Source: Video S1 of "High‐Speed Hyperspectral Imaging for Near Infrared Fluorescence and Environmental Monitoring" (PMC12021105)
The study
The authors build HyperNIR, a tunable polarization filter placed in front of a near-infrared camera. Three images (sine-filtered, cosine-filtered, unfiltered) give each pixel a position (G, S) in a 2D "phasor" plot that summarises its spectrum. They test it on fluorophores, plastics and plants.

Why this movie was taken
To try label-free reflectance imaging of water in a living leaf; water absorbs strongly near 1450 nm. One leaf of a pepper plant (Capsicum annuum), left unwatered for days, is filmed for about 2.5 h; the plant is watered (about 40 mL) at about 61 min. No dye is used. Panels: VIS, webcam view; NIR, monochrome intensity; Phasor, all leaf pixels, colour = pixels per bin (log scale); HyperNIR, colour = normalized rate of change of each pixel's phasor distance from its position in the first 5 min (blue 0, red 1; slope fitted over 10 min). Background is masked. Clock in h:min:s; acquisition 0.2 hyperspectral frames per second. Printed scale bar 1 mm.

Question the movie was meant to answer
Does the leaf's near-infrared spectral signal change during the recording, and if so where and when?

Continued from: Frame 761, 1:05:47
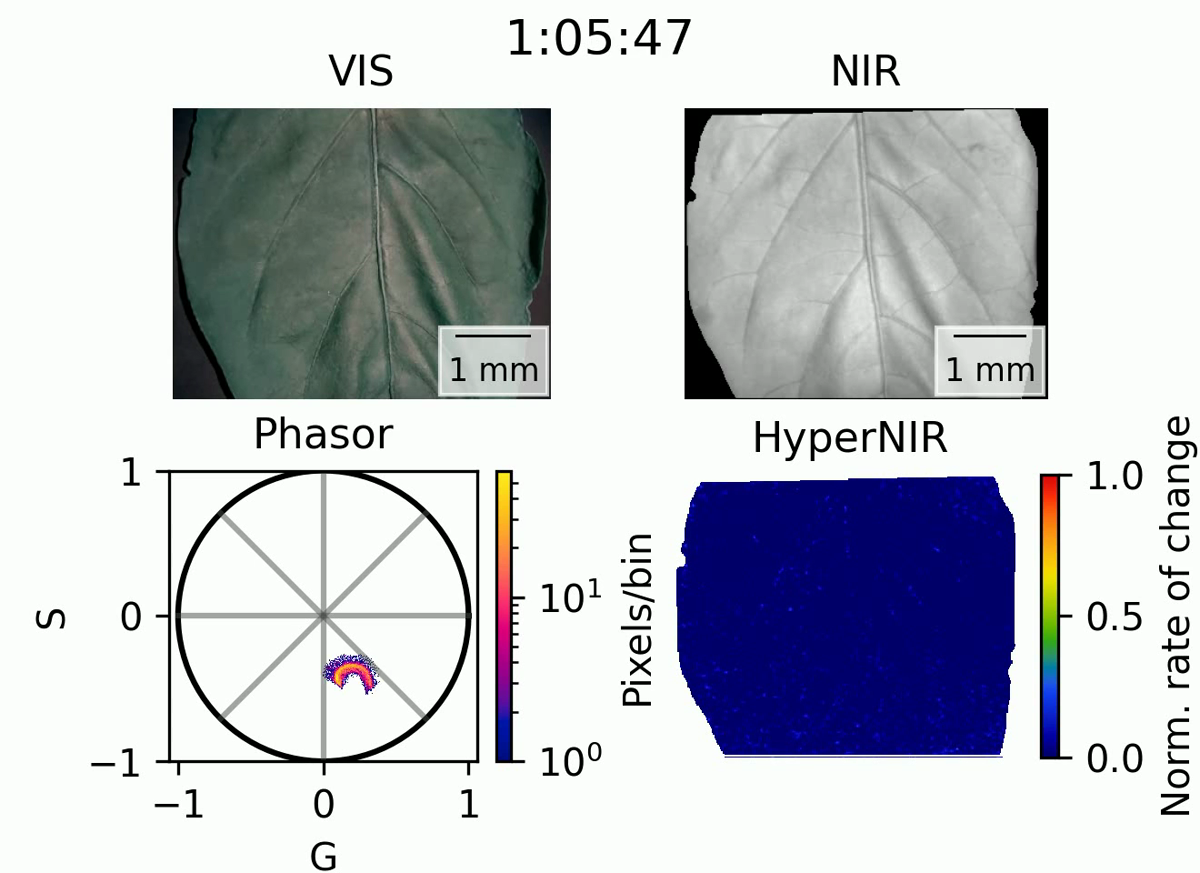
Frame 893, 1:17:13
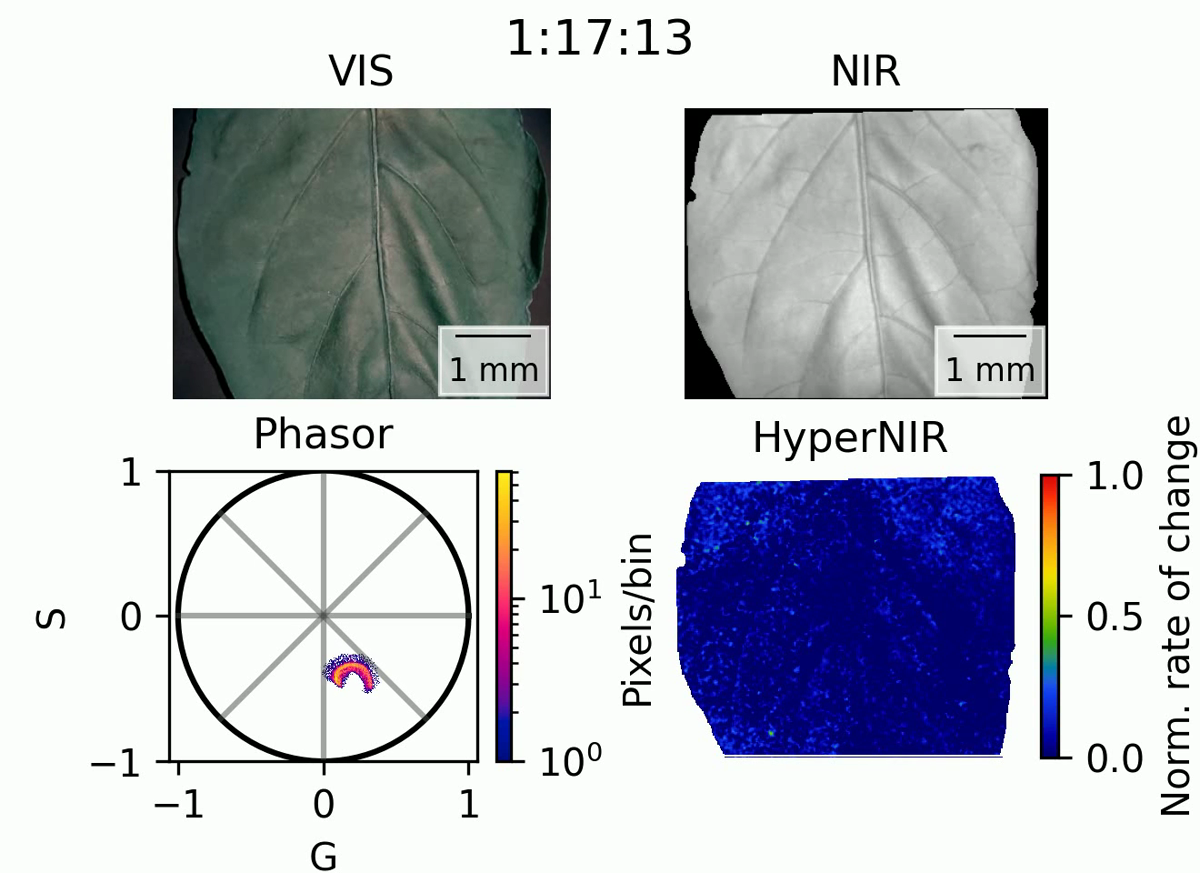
The leaf has turned around: within about 5–9 min of watering its slow drift reverses, probably the first sign of rehydration. From about 1:06–1:10 the blade's shading starts to move back toward its appearance at the start of the movie, in both the visible and NIR views, and by 1:17:13 it has undone about half of the first hour's change. Base and distal blade turn at much the same time, as expected if xylem tension eases along the whole vein network. Mean NIR brightness begins to fall, the direction expected of tissue gaining water.

The rate map lags. It stays almost silent until about 1:11:30, probably because it reports growing distance from the starting spectrum, and a leaf returning toward that start would read as zero. Low rates then strengthen in two basal patches, on both sides of the midrib, with weaker speckle along one margin. Slight turgor-driven lifting is part of the change, since the shading shift involves tilt. The phasor arc barely moves, so bulk recovery is not shown.

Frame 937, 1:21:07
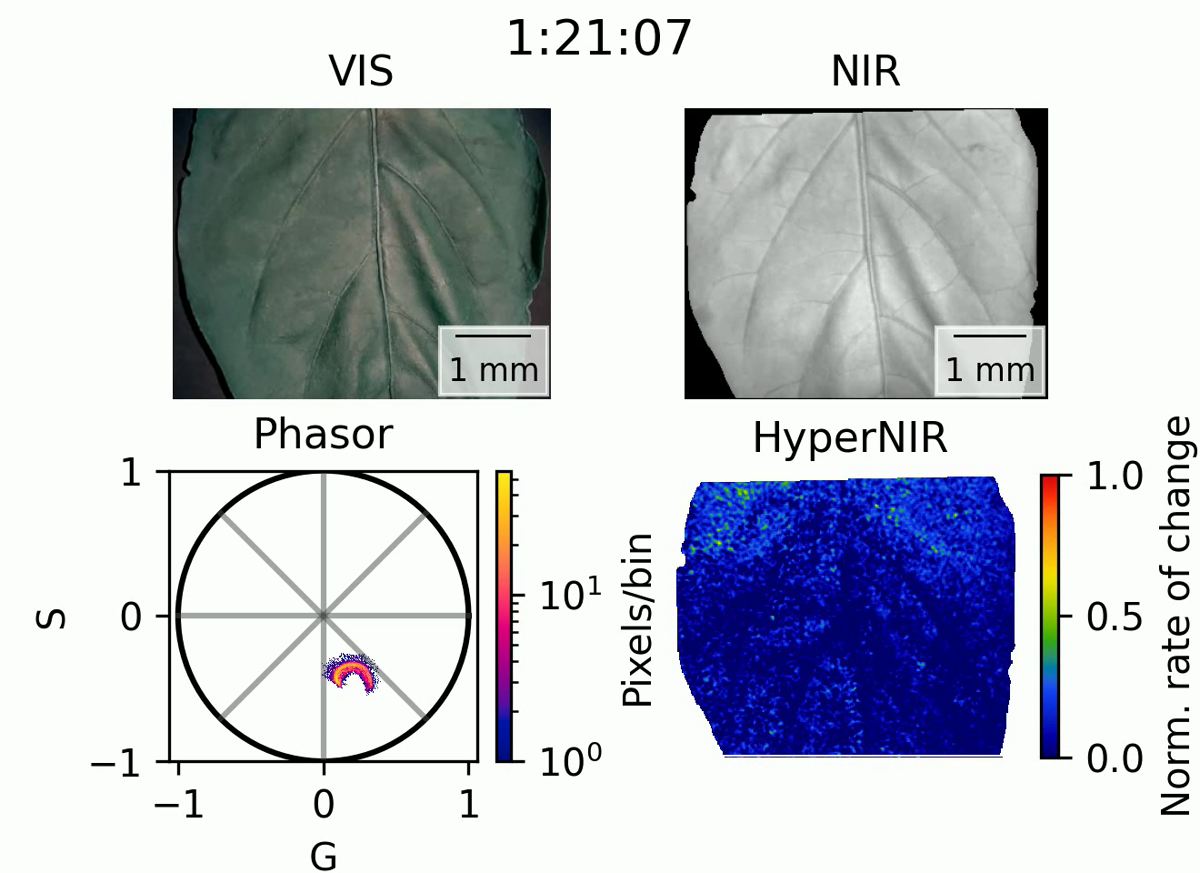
The leaf's response about 20 min after watering is accelerating, which strengthens the case for rehydration. In the rate map the basal blade holds almost steady until about 1:18:30, then changes faster on both sides of the midrib from 1:19:18. By 1:21:07 basal tissue averages about 0.15 of full scale, with scattered points near 0.4, above the vein-aligned baseline drift. Weaker speckle appears beside the midrib and between the more distal veins.

The return of the blade's shading also quickens, and about three quarters of the first hour's drift is now undone. Mean NIR brightness has passed below its starting level, as added water would make it. This change runs in the distal blade as well as the base, so the map's base-first order does not mark a water front reaching the base before the tip. More likely xylem tension has eased throughout, and local flow out of veins and into mesophyll sets the pace. Tilt from returning turgor contributes. The phasor arc has barely shifted.

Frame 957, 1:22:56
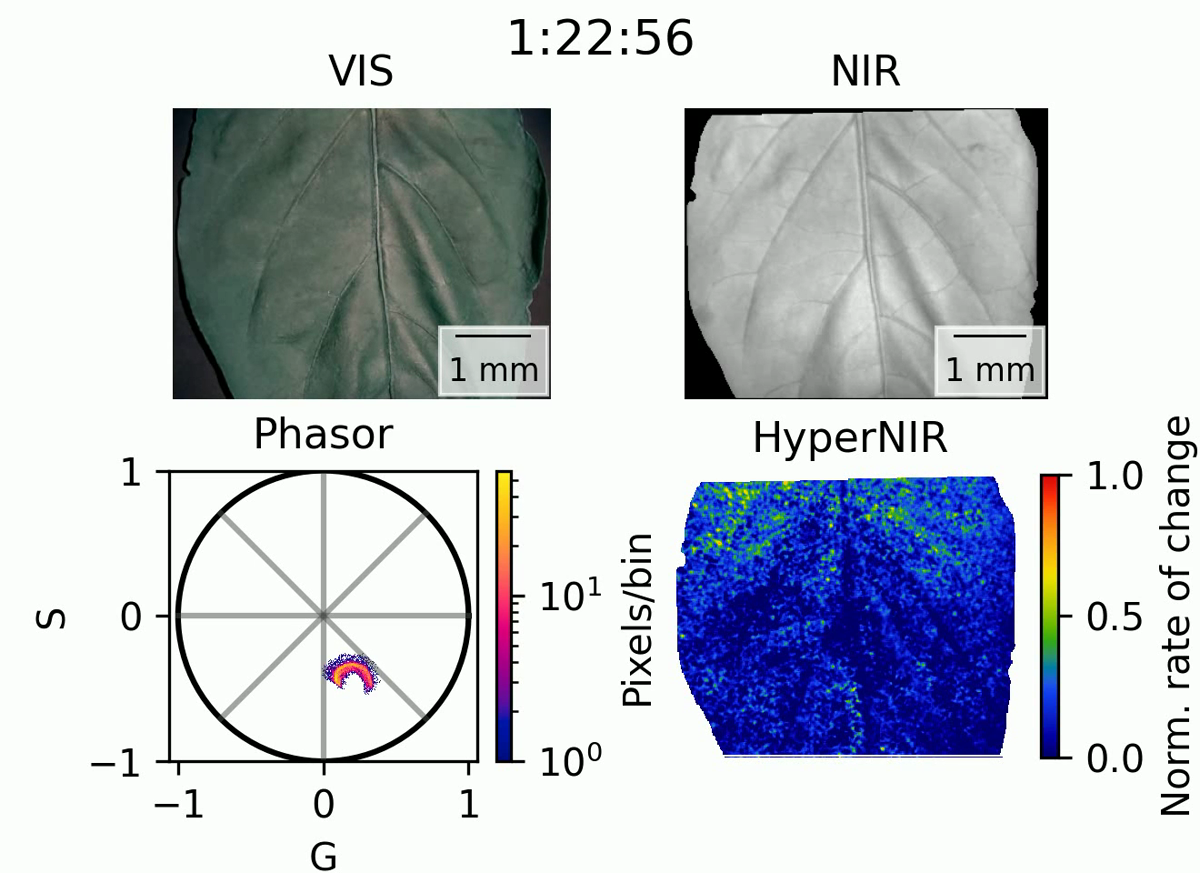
The leaf is now passing back through the state in which the movie found it, about 22 min after watering, and its response is spreading beyond the basal blade. The shading drift of the first hour is almost fully undone, slightly ahead at the base and a few minutes later beside the distal veins. Basal rates rise gradually until about 1:22:10, then faster; by 1:22:56 the basal mesophyll averages about a quarter of full scale, and only a few points reach half. Weaker change strengthens between the distal veins and in a narrow strip beside the distal midrib, while much of the mid-blade lags.

Because the map appears to register only growing distance from the start, tissue should light up once it passes that start. Part of the sharp acceleration and of the patchy order is therefore probably how the measure works. Local resistance to outflow, perhaps set by bundle-sheath aquaporins or embolised minor veins, may add to it. The basal midrib remains a slow line between active flanks, as expected of a conduit that stores little extra water. The phasor arc has still barely moved.

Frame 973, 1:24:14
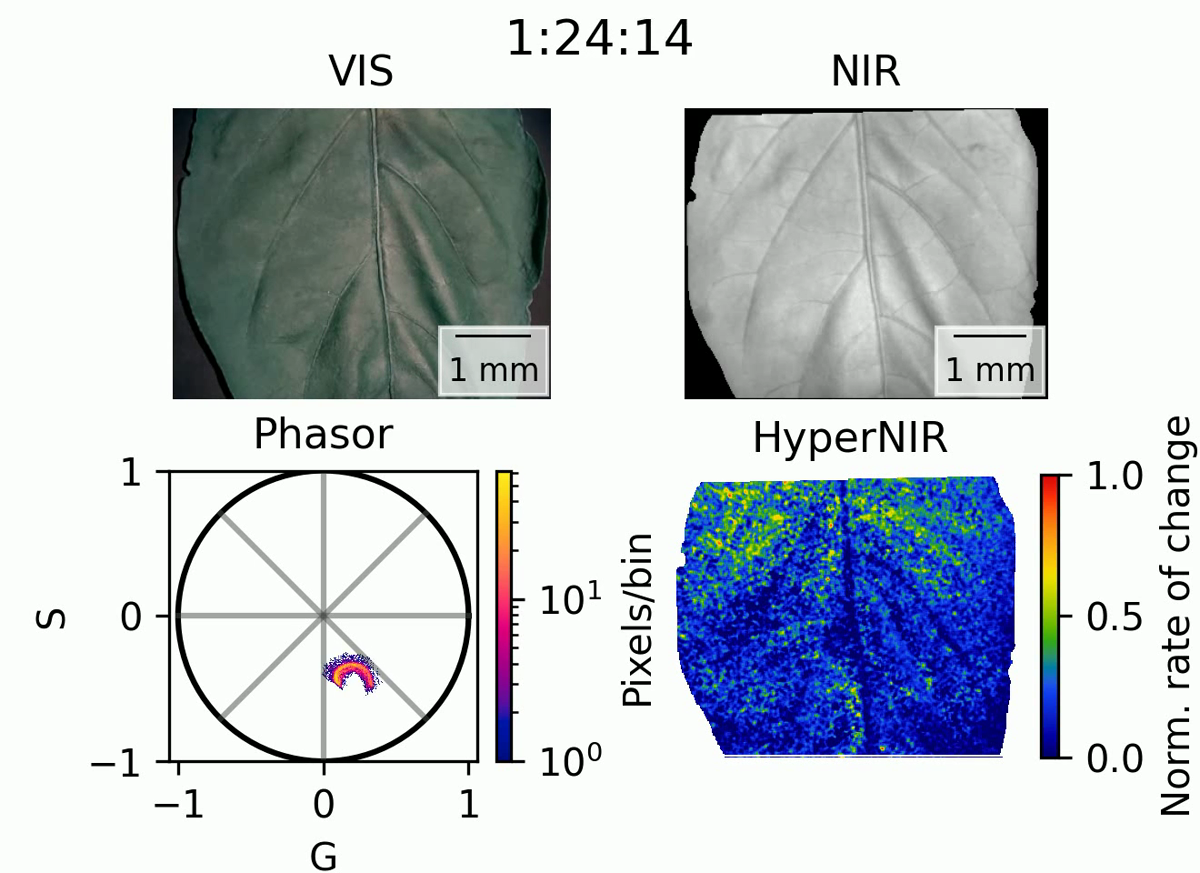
The leaf's response is still strengthening about 23 min after watering, and the rate map now follows tissue type: mesophyll changes quickly while the larger veins lag. Rates climb steadily over these 80 seconds. The basal blade on one half averages about a third of full scale, with roughly one point in ten past half, and change spreads into the interveinal tissue beside the midrib and between the lateral veins. The midrib stands out more sharply as a slow line, and lateral veins on one side also appear as slow lines between faster strips.

This reverses the baseline pattern, in which veins drifted most. It fits refilling of mesophyll, whose thin, extensible walls let cells gain volume, whereas lignified xylem conducts water with little swelling. The steady fall in NIR brightness, now about 0.4% below the start, points the same way. Regained turgor also tilts tissue and alters air spaces and scattering, so water gain is not the only contributor. Part of the mid-blade and one distal corner still lag, and the phasor arc remains nearly in place.

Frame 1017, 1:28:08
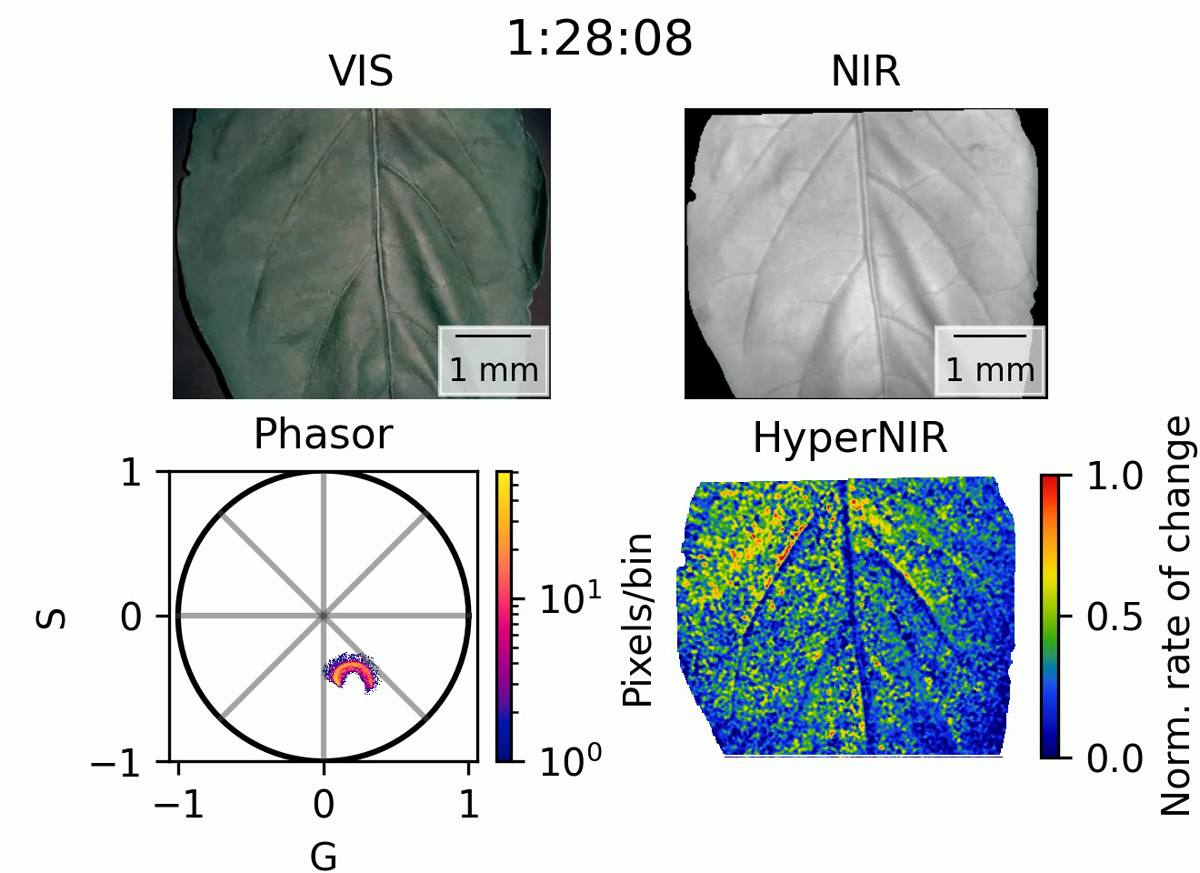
About 27 min after watering, the leaf's response has become blade-wide: the lagging mid-blade mesophyll has joined the fast base, as expected if refilling reaches the higher-resistance patches later. Change strengthens gradually until about 1:25:33, then fills the interveinal tissue by 1:28:08, mostly on one half of the blade. The opposite margin and adjoining distal corner stay slower, and the midrib remains a slow conduit. Mean NIR brightness keeps falling, to almost 1% below the start, and proportionally more than visible brightness, as water absorption would predict.

A thin line along one basal lateral vein speeds up from about 1:25:33 and approaches the top of the scale; a similar line follows along the opposite lateral vein by 1:28:08. So larger veins do not all lag. These narrow lines beside slower strips suggest swelling mesophyll is tilting the blade along its veins, and the shading of the folds has indeed begun to change in both views, though by well under 1%. Early refilling of cells bordering the vein is possible, but should give broader flanks on both sides. The phasor arc has barely moved.

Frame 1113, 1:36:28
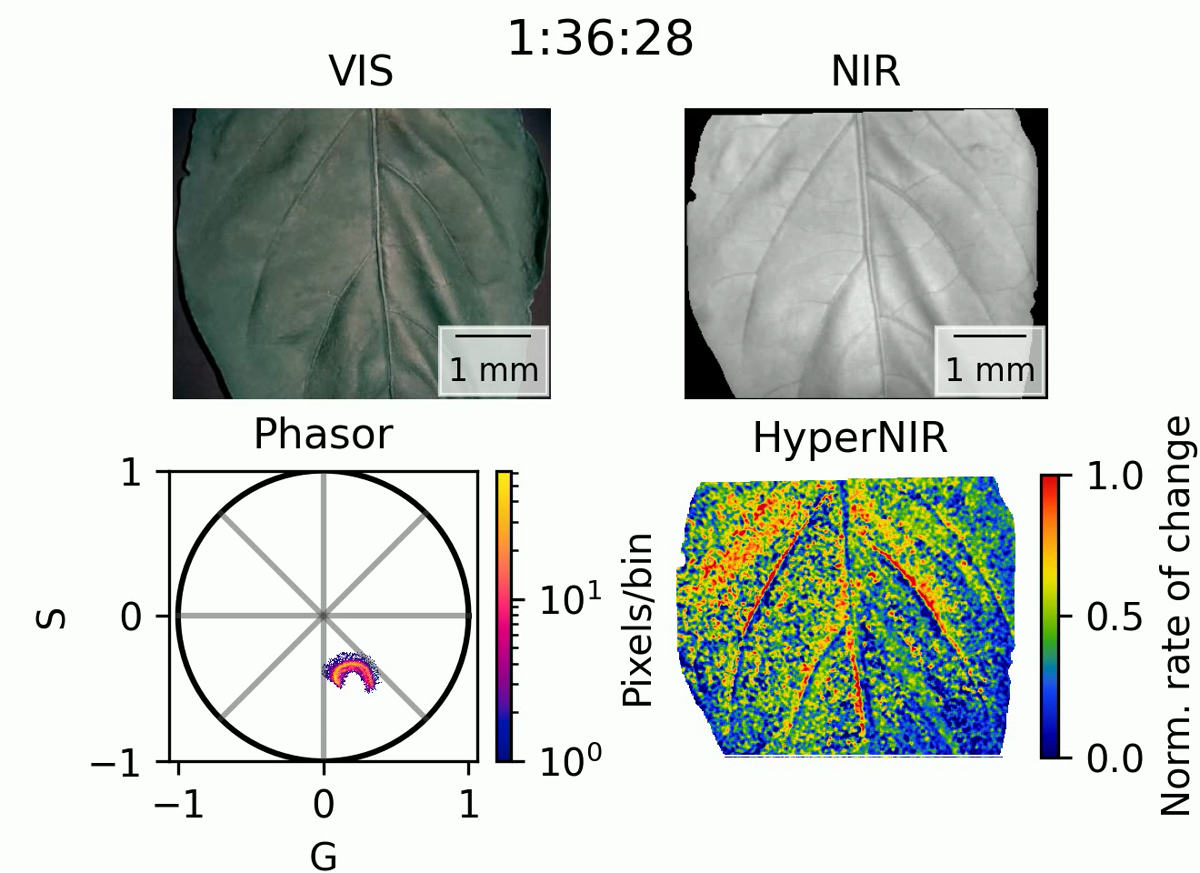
About 35 min after watering, the leaf's response is still speeding up, most strongly in the basal mesophyll on one half, where more than half of the tissue exceeds half scale and about a tenth is near the top by 1:36:28. The basal response began before the current 10 min fit, so its continued rise is probably real acceleration. This suits refilling that gains pace as xylem supply recovers. The rate map does not show direction, but NIR brightness does: it has fallen steadily to about 1.5% below the start, roughly 0.1% per minute, as tissue gaining water should. The opposite basal margin is now joining, while the distal corner on that side still lags.

The distal midrib is no longer simply a slow conduit: a fast line appears along it by about 1:30:44 and strengthens to near maximum. Like the basal lateral veins, it pairs a fast line with a slow strip, as expected if regained turgor tilts the tissue beside the vein. Shading along the folds is shifting by about 1% in both views, so some reshaping is under way. The phasor arc has hardly moved.

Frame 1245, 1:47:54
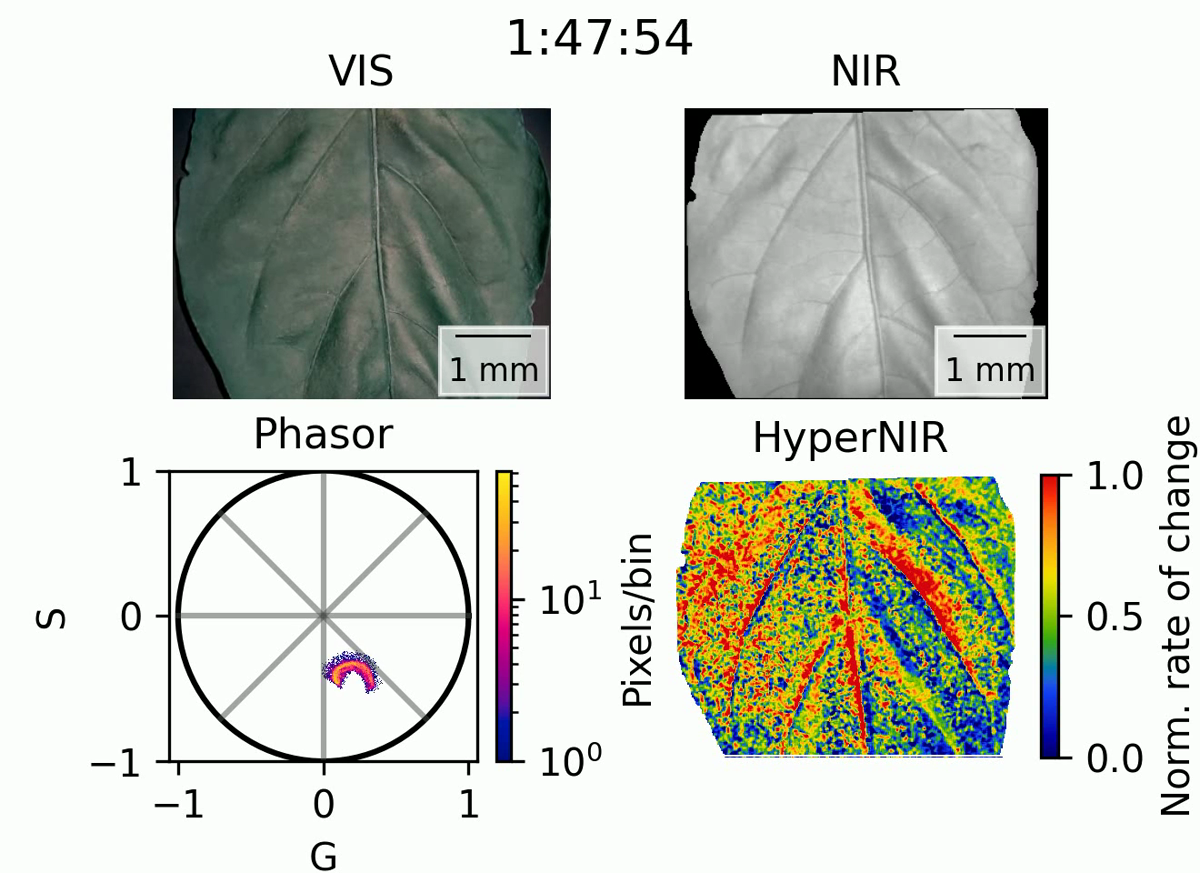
The leaf's rate map weakens, then rebounds to its strongest level yet, about 47 min after watering, but the leaf itself does not pause. Between 1:38:17 and 1:42:11 basal rates fall by about a quarter while fast lines along the midrib and lateral veins persist. By 1:47:54 about half of the blade exceeds half scale, and three quarters of one half's basal blade does. Through the dip, NIR brightness keeps falling at about 0.1% per minute and the blade's shading changes ever faster, so mesophyll did not evidently stop refilling; fit noise or lighting is likelier.

The other half has separated into bands: a broad fast strip lies along one lateral vein, a new fast line marks the next vein outward, and tissue between them has dropped toward zero. The fast strip keeps darkening in NIR, whereas some of the slow tissue has stopped darkening and, beside the midrib, begun to brighten. So these slow bands have not simply finished refilling; they are probably tilting the other way as the blade swells, and relief between the veins is becoming visible. The phasor arc remains almost in place, so full rehydration is not shown.

